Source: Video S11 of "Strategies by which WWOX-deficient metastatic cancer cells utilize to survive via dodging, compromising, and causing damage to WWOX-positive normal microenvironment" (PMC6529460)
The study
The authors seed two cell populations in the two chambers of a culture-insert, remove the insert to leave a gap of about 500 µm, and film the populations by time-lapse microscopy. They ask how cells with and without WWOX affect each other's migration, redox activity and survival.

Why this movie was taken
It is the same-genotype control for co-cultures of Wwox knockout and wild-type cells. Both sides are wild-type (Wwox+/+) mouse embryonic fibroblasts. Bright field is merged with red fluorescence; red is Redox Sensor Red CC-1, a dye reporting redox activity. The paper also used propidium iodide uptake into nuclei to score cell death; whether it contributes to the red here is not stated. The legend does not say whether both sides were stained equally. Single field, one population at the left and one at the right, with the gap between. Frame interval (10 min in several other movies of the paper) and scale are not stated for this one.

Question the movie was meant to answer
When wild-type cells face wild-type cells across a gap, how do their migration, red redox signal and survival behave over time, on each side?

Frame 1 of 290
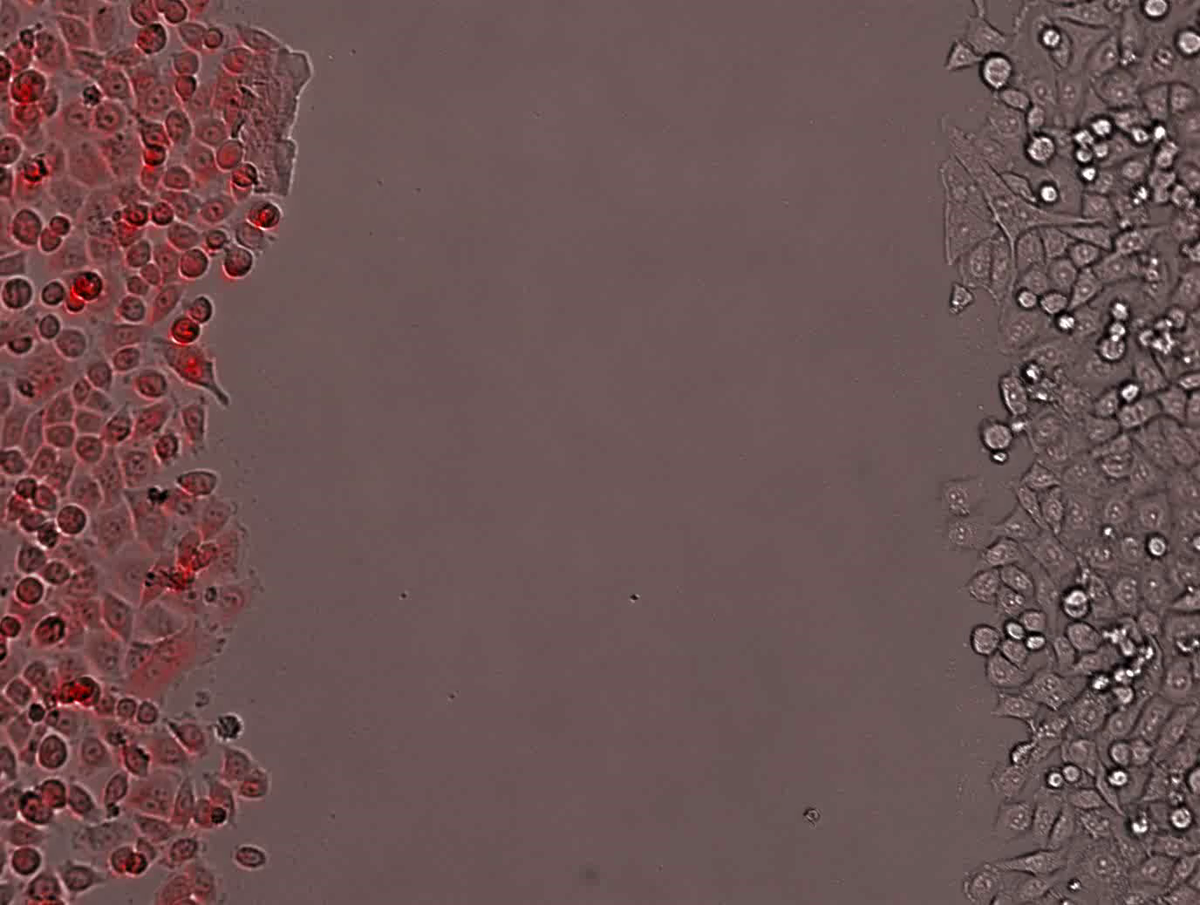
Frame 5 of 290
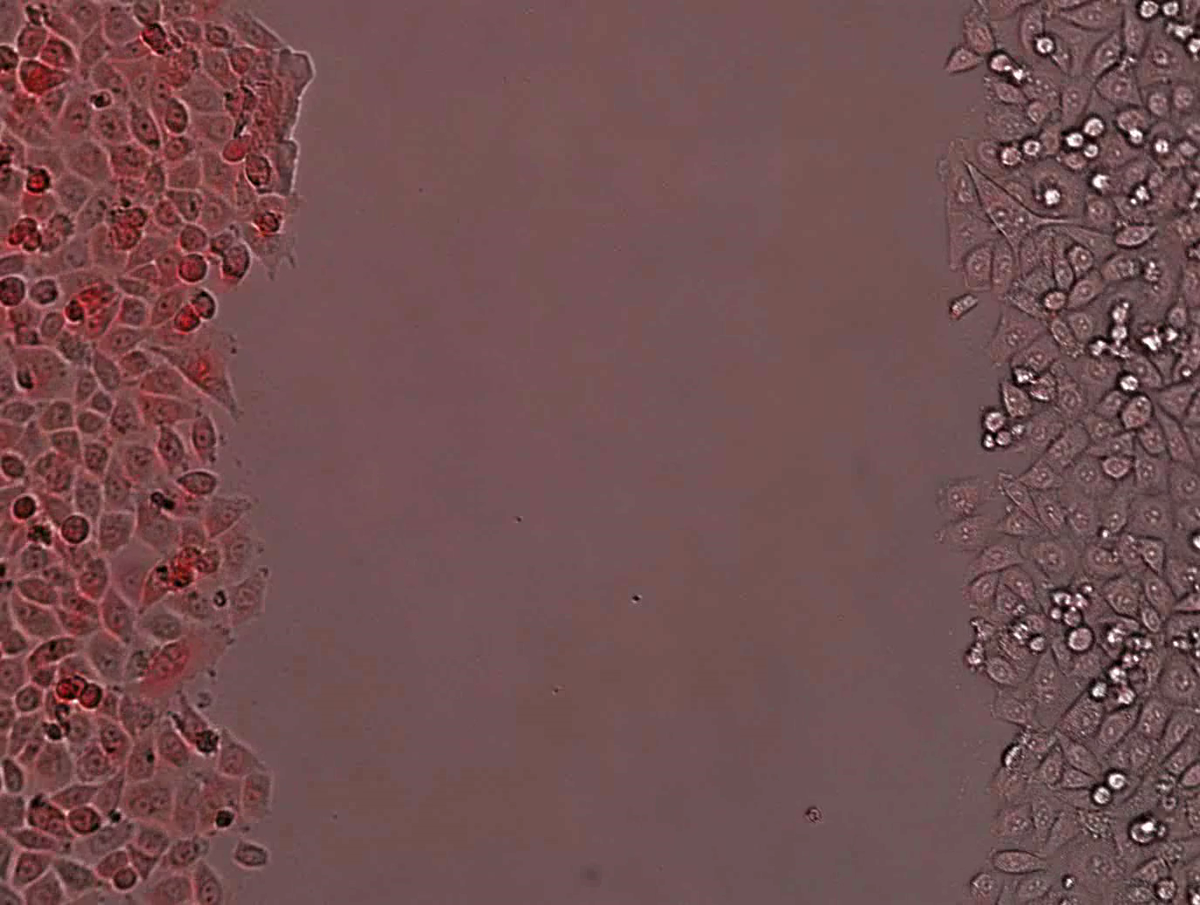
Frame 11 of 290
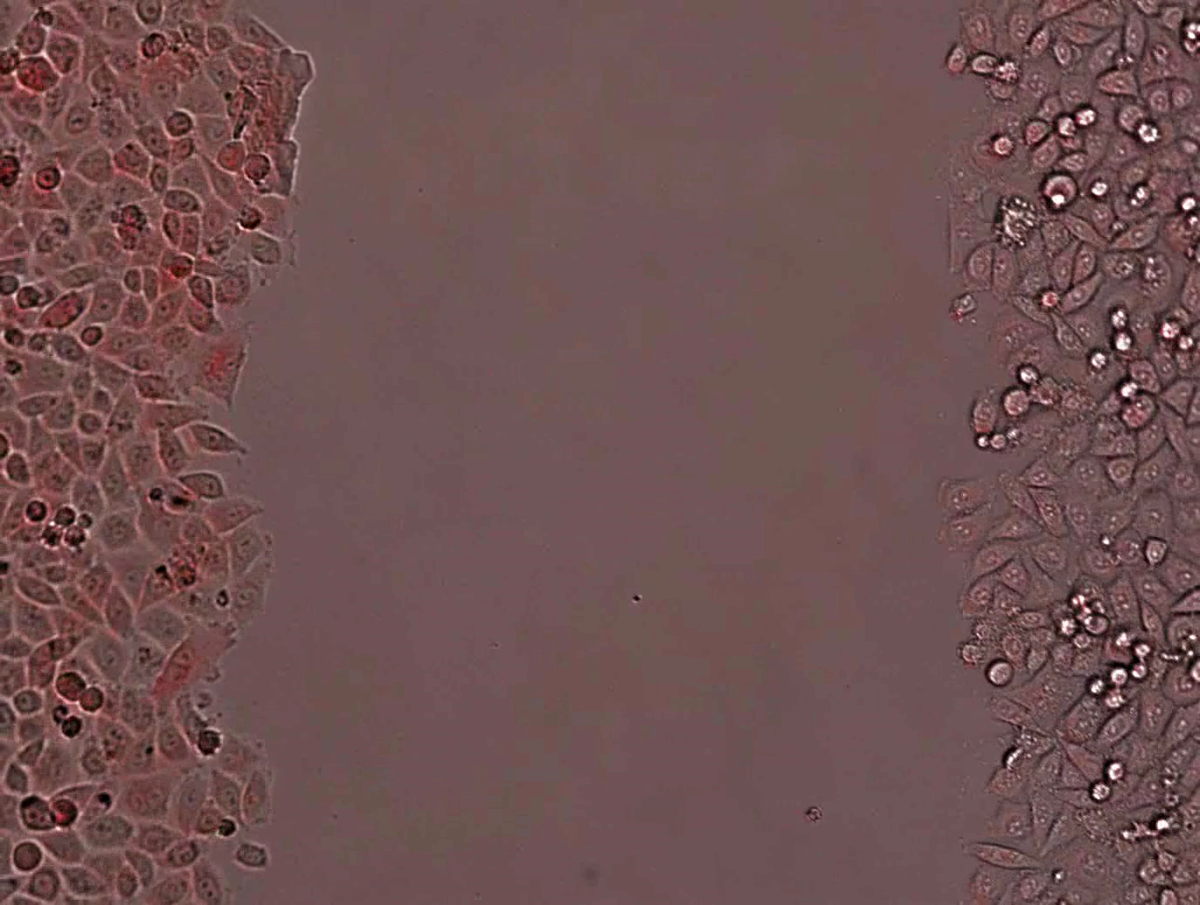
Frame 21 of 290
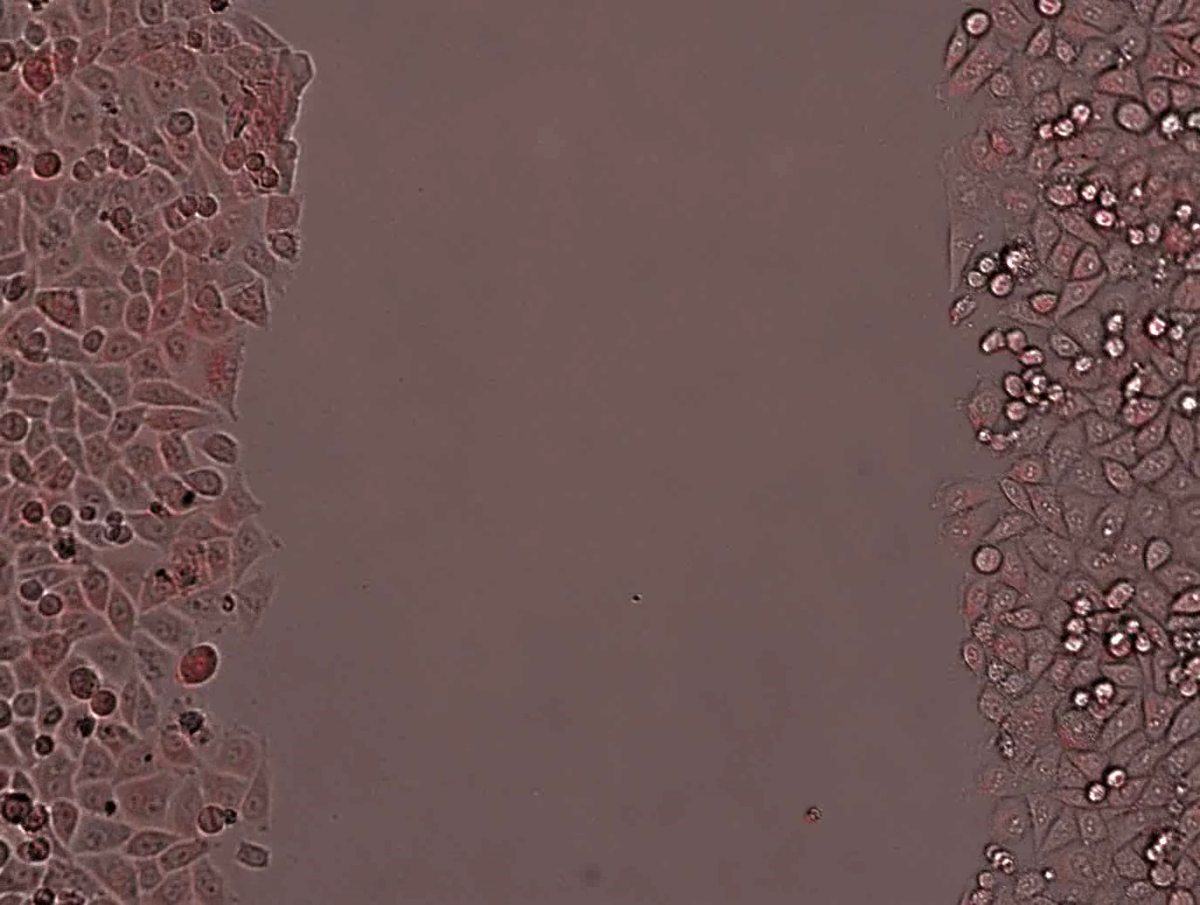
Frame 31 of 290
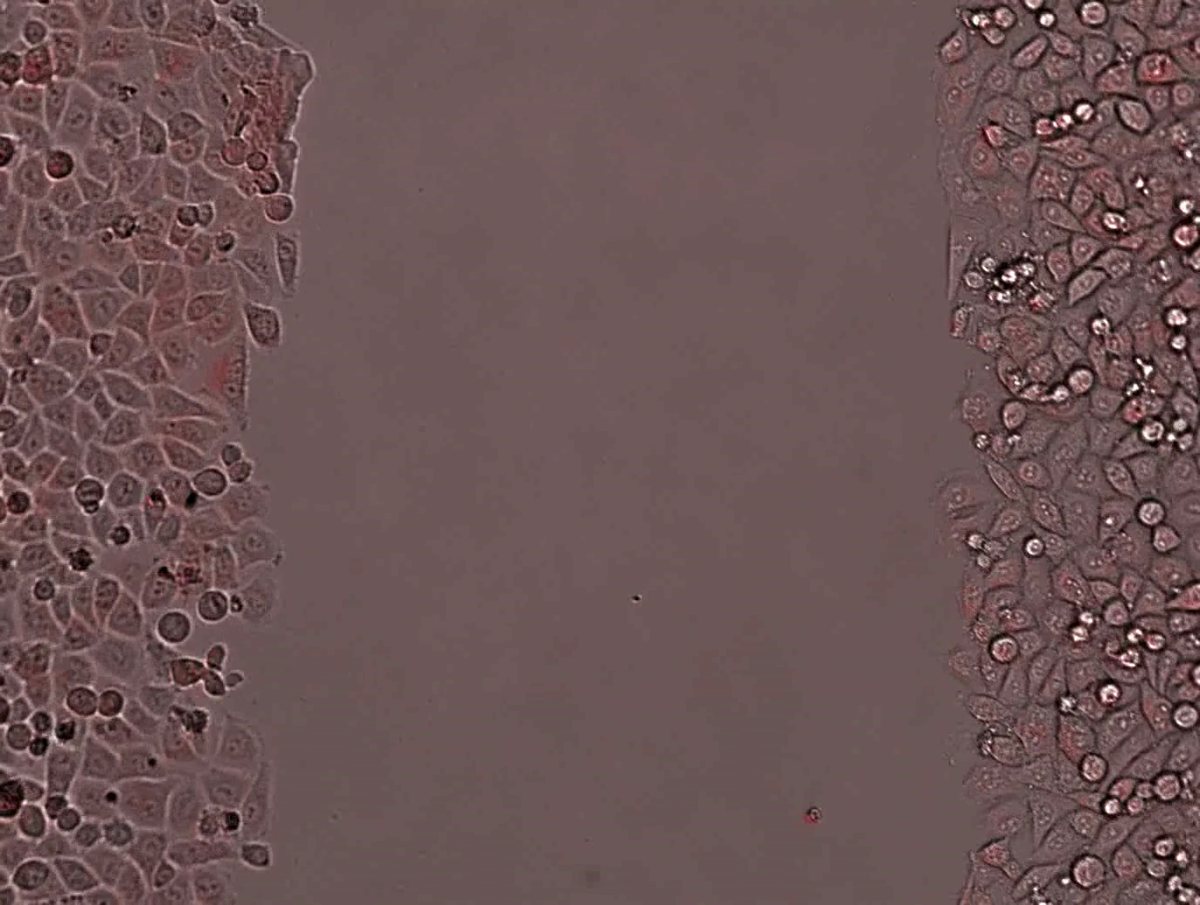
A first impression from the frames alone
Redox dye equalises between the two sheets across a gap no cell has crossed. Frames: the left sheet starts strongly labelled and the right almost unlabelled. A haze fills the gap around frame 5, then flat and rounded right cells gain signal together while the left loses it, and the sheets look about equal by frames 31-43. Established: small lipophilic dyes can leave cells and diffuse hundreds of micrometres quickly. Inference: the right-hand gain is mainly transferred dye. In the knockout/wild-type movies, a remote 'redox response' before contact could then be partly dye transfer. Bleaching may add to the left-hand loss.

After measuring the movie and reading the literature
Redox dye drifts across the gap between cells
In one control movie where only the left cells start out red, a red haze spreads through the empty gap and the far cells then turn red while the left cells fade, which looks like dye carried through the medium and not a redox response signalled from cell to cell.

The decisive tests cannot be done on these files: nobody swapped the stained side or moved the medium. What follows is one wild-type/wild-type field.

The two sheets do not start alike. At frame 1 the left is strongly red and the right has no measurable cellular red. A haze then enters the bare gap. At frame 3 it is measurable only toward the left, by frame 4 it spans the gap, and it peaks at frame 6, 15 units above baseline. Raw red over the right sheet rises with the haze at frame 4; signal above the haze follows from frame 5. All 110 right tiles are up by frame 13, near tiles before far ones in 19 of 22 rows. The left falls in 109 of 110 tiles. By frame 43 both sheets sit about 11 units above a gap no cell has crossed. Focus, gain and codec steps do not explain opposite, cell-shaped changes.

The simplest biology is a small permeant dye shared through the medium. Outside support is strong: the group's 2021 follow-up states that CC1 was added to the left chamber before the assay, and scores the far side by "CC1 incorporation". That this movie was dosed the same way is inference. Whether dye left the cells or was carried over from their chamber is untested. A haze at the same frames in S10, and a top-bottom gradient here, suggest a source wider than this sheet. Bleaching probably adds to the left loss; Cell Tracker Red cells in S16 fade on both sides without haze.

The extension to the knockout/wild-type movies is weaker. In S10 there is no bright donor sheet, near tiles lead in only 14 of 21 rows, the gain does not track the haze, and about half of the wild-type gain by frame 43 comes after it. A genuine genotype effect may remain. One consequence is more solid: the knockout side's mean follows the cell-free gap (r=0.91) while its gap-subtracted signal is flat through frame 12, so its early peak in Fig. 6b is probably mostly background.

The paper plots the converging curves in Fig. 6b, yet says this control showed no increased redox activity. Supplement Figs S8-S10 show no CC-1 data. Contact-free dye transfer is known for mitochondrial dyes (PMC13030966) and efflux for a redox probe (PMC8147027); I found none for CC-1. This is a known kind of artefact in a new place: far-side CC-1 intensity is not a clean redox readout in this control.

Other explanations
1) Right cells held equal but still reduced, non-fluorescent dye and oxidised it after sensing the left. For: CC-1 fluoresces after oxidation (established), so a dark frame 1 cannot exclude dark dye; raw right signal rises together with the haze. Against: no reason for a gap haze or a near-to-far order; left-chamber dosing in the follow-up. 0.10 as main cause.
2) Instrument, exposure or display change. For: S10 haze at the same frames. Against: left falls while right gains cellular texture (SD 0.8 to 6.9). 0.03.
3) Codec artefact. Steps are real, but cannot make cell-shaped signal. 0.01 for the gain; may distort timing.
4) Bleaching, a rival for the LEFT loss only: S16 loses red on both sides with no haze. Likely partial contributor (0.6).
5) Propidium iodide/death: every right tile gains, flat attached cells included. 0.01.

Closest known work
Nearest: PMC8211909 (passages opened). Same group and insert assay; CC1 at the left chamber, far-side "CC1 incorporation" read as induced redox activity; "non-specific uptake of CC-1 ... at time zero". Same: one-sided dye, far-side gain. New here: the visible haze, the order of events in the WT/WT control, and the dye-transfer reading.
PMC13030966 (2026; passages opened): MitoTracker, and TMRM, pass from astrocytes to neurons without mitochondria; MitoTracker also via conditioned medium. Same: contact-free dye transfer mistaken for biology. Differs: dye, cells, conclusion at stake.
PMC10917768 (2024; passages opened): MitoTracker Red transfer is not mitochondrial transfer, but needed contact (transwell negative), unlike here.
PMC8147027 (passages opened): DCF is taken up fast and about 50% lost in 20 min, skewing redox readouts; no donor/acceptor pair.
Searches 18-20 and 24-26 found no report of CC-1 transfer.

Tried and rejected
- Near-to-far test in S10: came out against (14/21 rows, CI includes zero).
- Increment-haze correlation: 0.73 to 0.77 in S12, only 0.15 to 0.32 in S10; not used as proof, as both are trends.
- First near-far strips in S12 straddled the sheet edge; redone inside the sheet.
- Gap debris at (812,806) as a cell-free dye sensor: red +3 to +110 by f43, but cell-sized and still rising after the haze clears. Not used.
- Diffusion constant and mass balance: frames too coarse, chroma quantised, bleaching unknown.
- Haze as pure codec, gain or focus artefact: rejected.
- S13 as a CC-1 comparison: no colour.

